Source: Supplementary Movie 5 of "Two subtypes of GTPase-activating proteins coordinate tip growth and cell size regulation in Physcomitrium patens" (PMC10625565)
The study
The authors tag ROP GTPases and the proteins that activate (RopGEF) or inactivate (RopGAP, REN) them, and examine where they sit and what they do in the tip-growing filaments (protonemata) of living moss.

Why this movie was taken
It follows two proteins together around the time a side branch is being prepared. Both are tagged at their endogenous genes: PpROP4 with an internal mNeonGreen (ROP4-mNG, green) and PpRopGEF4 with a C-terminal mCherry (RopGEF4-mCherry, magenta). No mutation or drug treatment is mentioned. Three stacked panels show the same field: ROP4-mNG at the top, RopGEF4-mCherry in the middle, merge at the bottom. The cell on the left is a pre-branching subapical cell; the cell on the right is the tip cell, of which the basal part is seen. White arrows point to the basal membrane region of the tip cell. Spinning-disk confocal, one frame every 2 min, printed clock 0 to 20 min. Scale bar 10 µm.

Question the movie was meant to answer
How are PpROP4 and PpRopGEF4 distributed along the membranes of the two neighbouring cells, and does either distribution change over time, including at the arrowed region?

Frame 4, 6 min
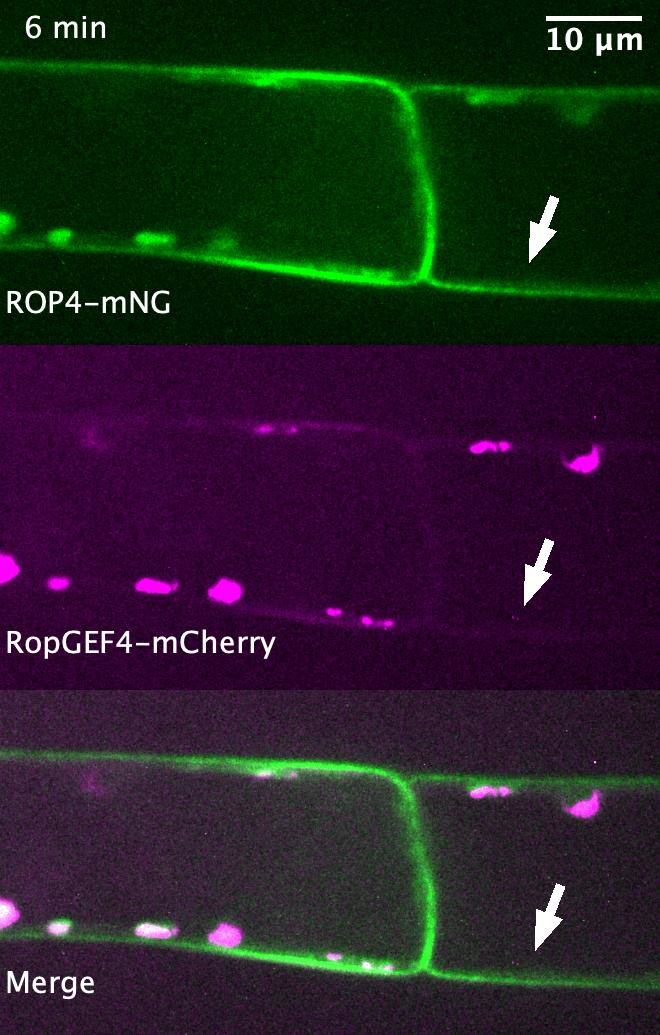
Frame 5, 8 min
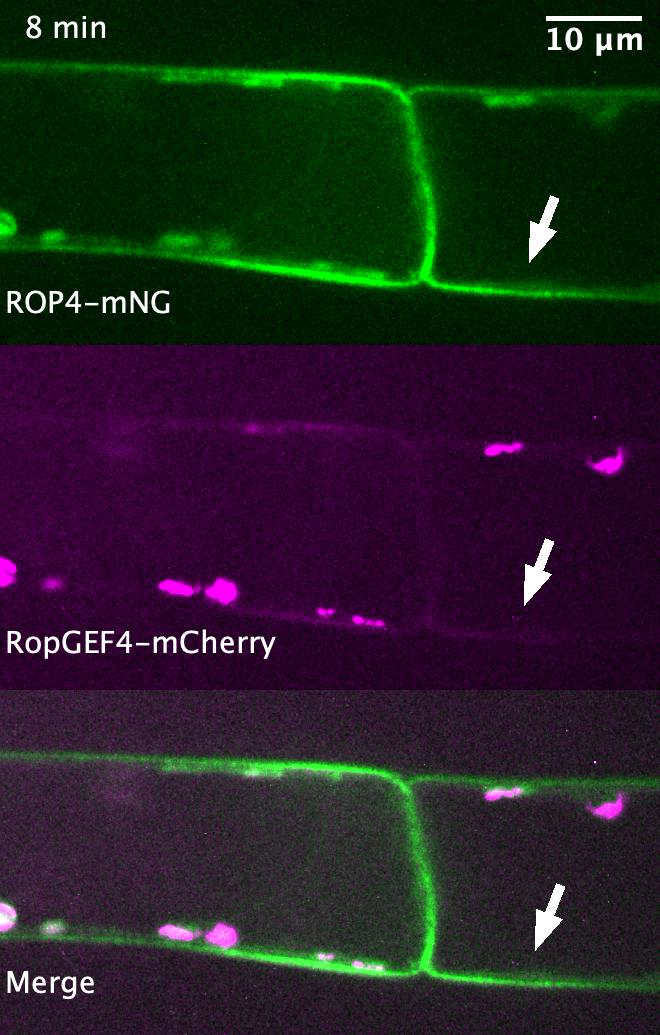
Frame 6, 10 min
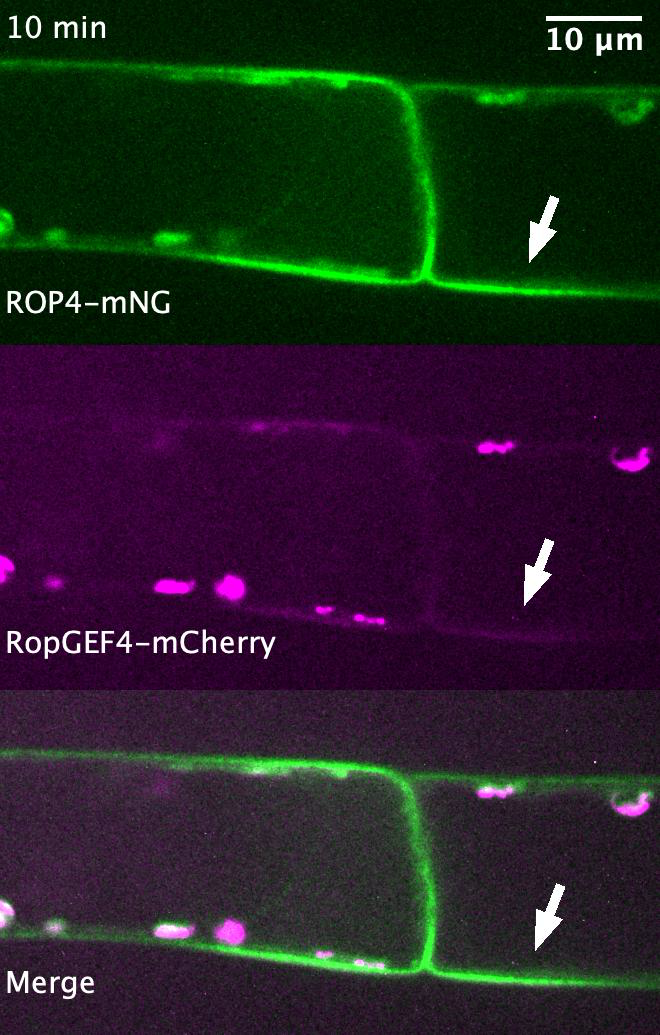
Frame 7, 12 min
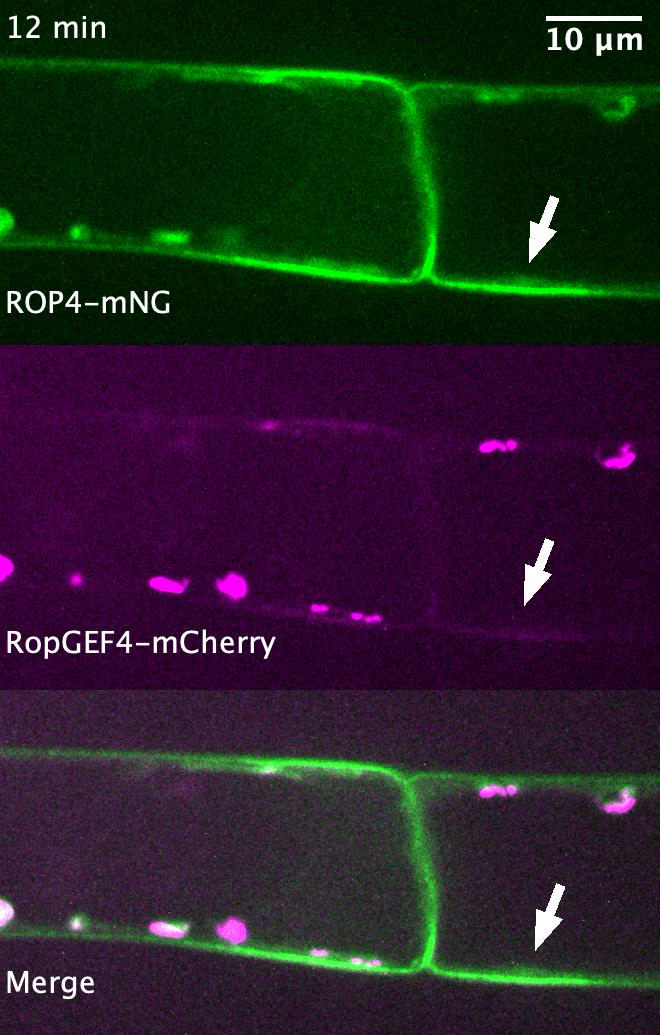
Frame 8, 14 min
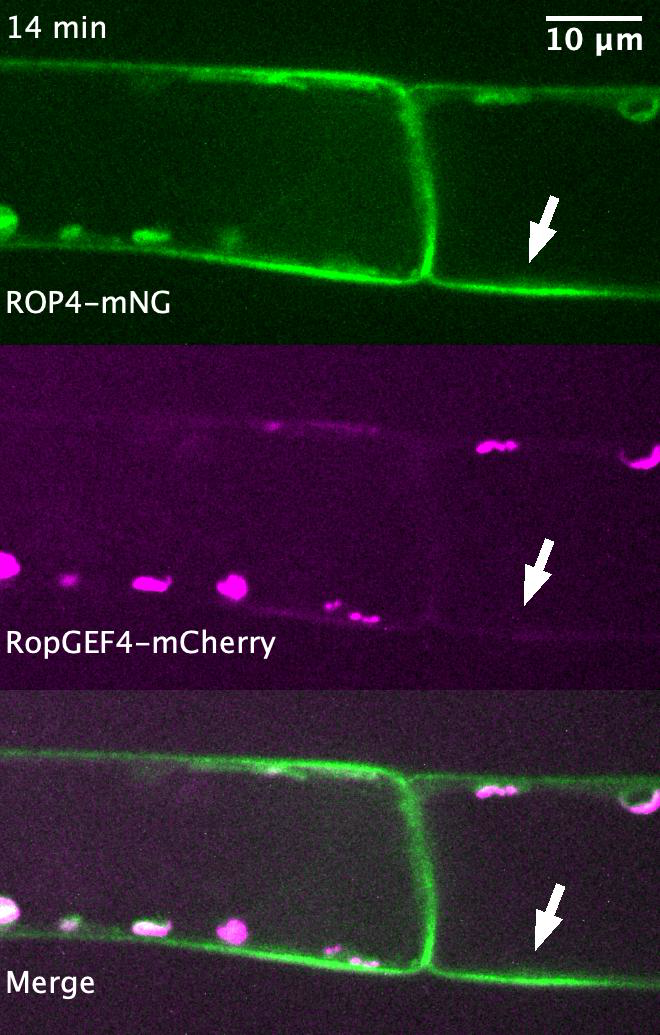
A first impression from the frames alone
Domain starts at the cross-wall corner, spreads toward the tip, then is lost from the corner first. Seen: at 6 min the gain is confined to about the first 6 µm from the cross wall; by 12 min it reaches about 15 µm. At 14 min the far margin has stopped while the cross-wall side thins, and what remains then fades in place. Inference: first-formed, first-lost order resembles an excitable pulse with delayed negative feedback, so each stretch holds ROP4 for a limited time. Lateral drift of one patch is less favoured because the far margin stops and nothing reappears farther along. With 2 min sampling and one event, the order has moderate confidence.

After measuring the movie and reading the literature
Moss polarity patch spreads, then fades corner first
In the one moss tip cell filmed (1 of 1 ROP4 events), a short-lived patch of the polarity protein ROP4 rises first beside the cross wall, spreads about 17 µm along the side wall and fades in the same order, but the one comparable film, of two partner proteins, shows a different order, and the cause is untested.

What is missing comes first. This is one ROP4 event in one cell at 2-min sampling. No test of mechanism can be run on it, and the only comparable film came out against the order.

ROP GTPases mark where a moss cell grows. Here the tip cell briefly gathers ROP4 on its flank beside the cross wall. The first reader said that the patch starts at the corner, spreads tipward and is lost from the corner first. For ROP4 that is seen (1 of 1 events). The gain covers 1-7 µm at 6 min and 1.5-16.9 µm at 12 min; at 14 min the outer margin has stopped while the inner one has receded to 4.1 µm, and to 7.5 µm at 16 min. Far membrane rises about 2.4 min and falls about 2.1 min after near membrane, and every threshold tried agrees. Focus, bleaching, clipping and measuring width do not explain it, although part of the opposite flank was unusable as a control.

Several measurements weaken it. The lag is about one frame, mostly within the first 8 µm. RopGEF4 looks similar but its lag intervals include zero. A moving patch with changing brightness fits nearly as well as a tilted pulse, although drift alone cannot explain growth and disappearance of the signal.

In Movie 6, RopGEF4 rises almost together along the flank and leaves the corner last, at 54-56 min against 22-28 min farther out. It has no ROP4 channel, so it does not refute the ROP4 order, but the repeat count is 0 of 1. RopGAP1 timing there is mixed: one measure links its early arrival to early RopGEF4 loss at 10-12 µm, another runs the other way. Movie 2 shows only the apex.

The best reading is a transient domain that spreads or shifts tipward and disassembles. The excitable-pulse mechanism with delayed negative feedback is inference; 6-8 min of dwell at each position fits it, but nothing tests it.

The source paper already reports transient domains that in some cases moved along the membrane, and Fig. 2c shows a slanted ROP4 kymograph, perhaps of another cell. Fig. 2b, Fig. 6 and Supplementary Fig. 1 do not show the order. Transient GTPase patches with GEF and GAP feedback are known in fission yeast, and Rho waves in animal oocytes.

What remains new is the direction, order and local dwell time in this one event: a detail of a reported phenomenon. Faster imaging of several ROP4 events with RopGAP1, and photoconversion on the flank, would decide.

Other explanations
1. Lateral drift of one patch plus brightness change (0.3; overlaps with the above). Against its pure form: outer margin stops and total signal grows then vanishes. For: AIC 854 against 846, so not excluded; the paper describes mobile particles.
2. Spread outward, then one loss time everywhere (0.1). For: beyond 8 µm the fall is nearly simultaneous. Against: near-far fall lag 2.1 min; AIC 855 against 828 when a loss slope is allowed.
3. RopGAP1 clearing the domain in order (0.2 as mechanism). Not imaged in Movie 5. Evidence in Movie 6 is mixed and depends on the measure. For: by half-height, RopGAP1 rises early at 10-12 µm (14-16 min), where RopGEF4 leaves early (22-24 min); and RopGAP1 follows RopGEF4. Against: overall half-height correlation is not significant (rho 0.47, p 0.12); by a fixed level RopGAP1 comes first at the corner (18-22 min), where RopGEF4 stays longest (rho -0.87). Adjacent bins are not independent.
4. Membrane tilting through the focal plane (0.05). Against: tracked ridge, distal flank and left-cell flanks show no pulse. A local z-tilt cannot be excluded without stacks.
5. Bleaching or display scaling (<0.02). Against: local rise then fall; references drift slowly.

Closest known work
Nearest, opened: PMC10625565 (source). Same domain, its transience, and movement along the membrane in some cases. Left as new: only the direction and order of rise and loss, and local dwell time, in 1 event.
PMC6070293 (opened, passages): fission-yeast Ras1/Cdc42 patches appear and disappear by GEF positive feedback and Gap1 negative feedback, with Gap1 broader and longer lasting. Same kind of transient patch; differs in organism and in exploring by discrete jumps.
PMC9206115 (opened, passages): animal Rho waves chased by the GAP RGA-3/4. Same front-back idea; repeated waves and tested feedback there.
PMC6473103 (opened, passages): PpROP1 at tip and cross wall of moss apical cells; no transient flank domain in passages read.
PMC10813580 (opened, passages): ROP4 tagging; none found in passages read.

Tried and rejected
- Separable rise and fall: rejected by fit.
- Focus, drift, bleaching, clipping and band width as causes: not supported.
- RopGEF4 as independent confirmation of order: not significant.
- Movie 6 as a repeat: failed. My earlier statement that its RopGEF4 domain spreads outward rested on a fixed threshold (edge 6.9 to 10.7 µm); by half-height the rise is about simultaneous.
- RopGAP1 timing as cause of loss: mixed.
- Matching Fig. 2c to this event: left open.
- Searches found no plant ROP pulse of this form; openly licensed titles and abstracts only.
- Cannot be run here: faster imaging, photoconversion, refractory period.

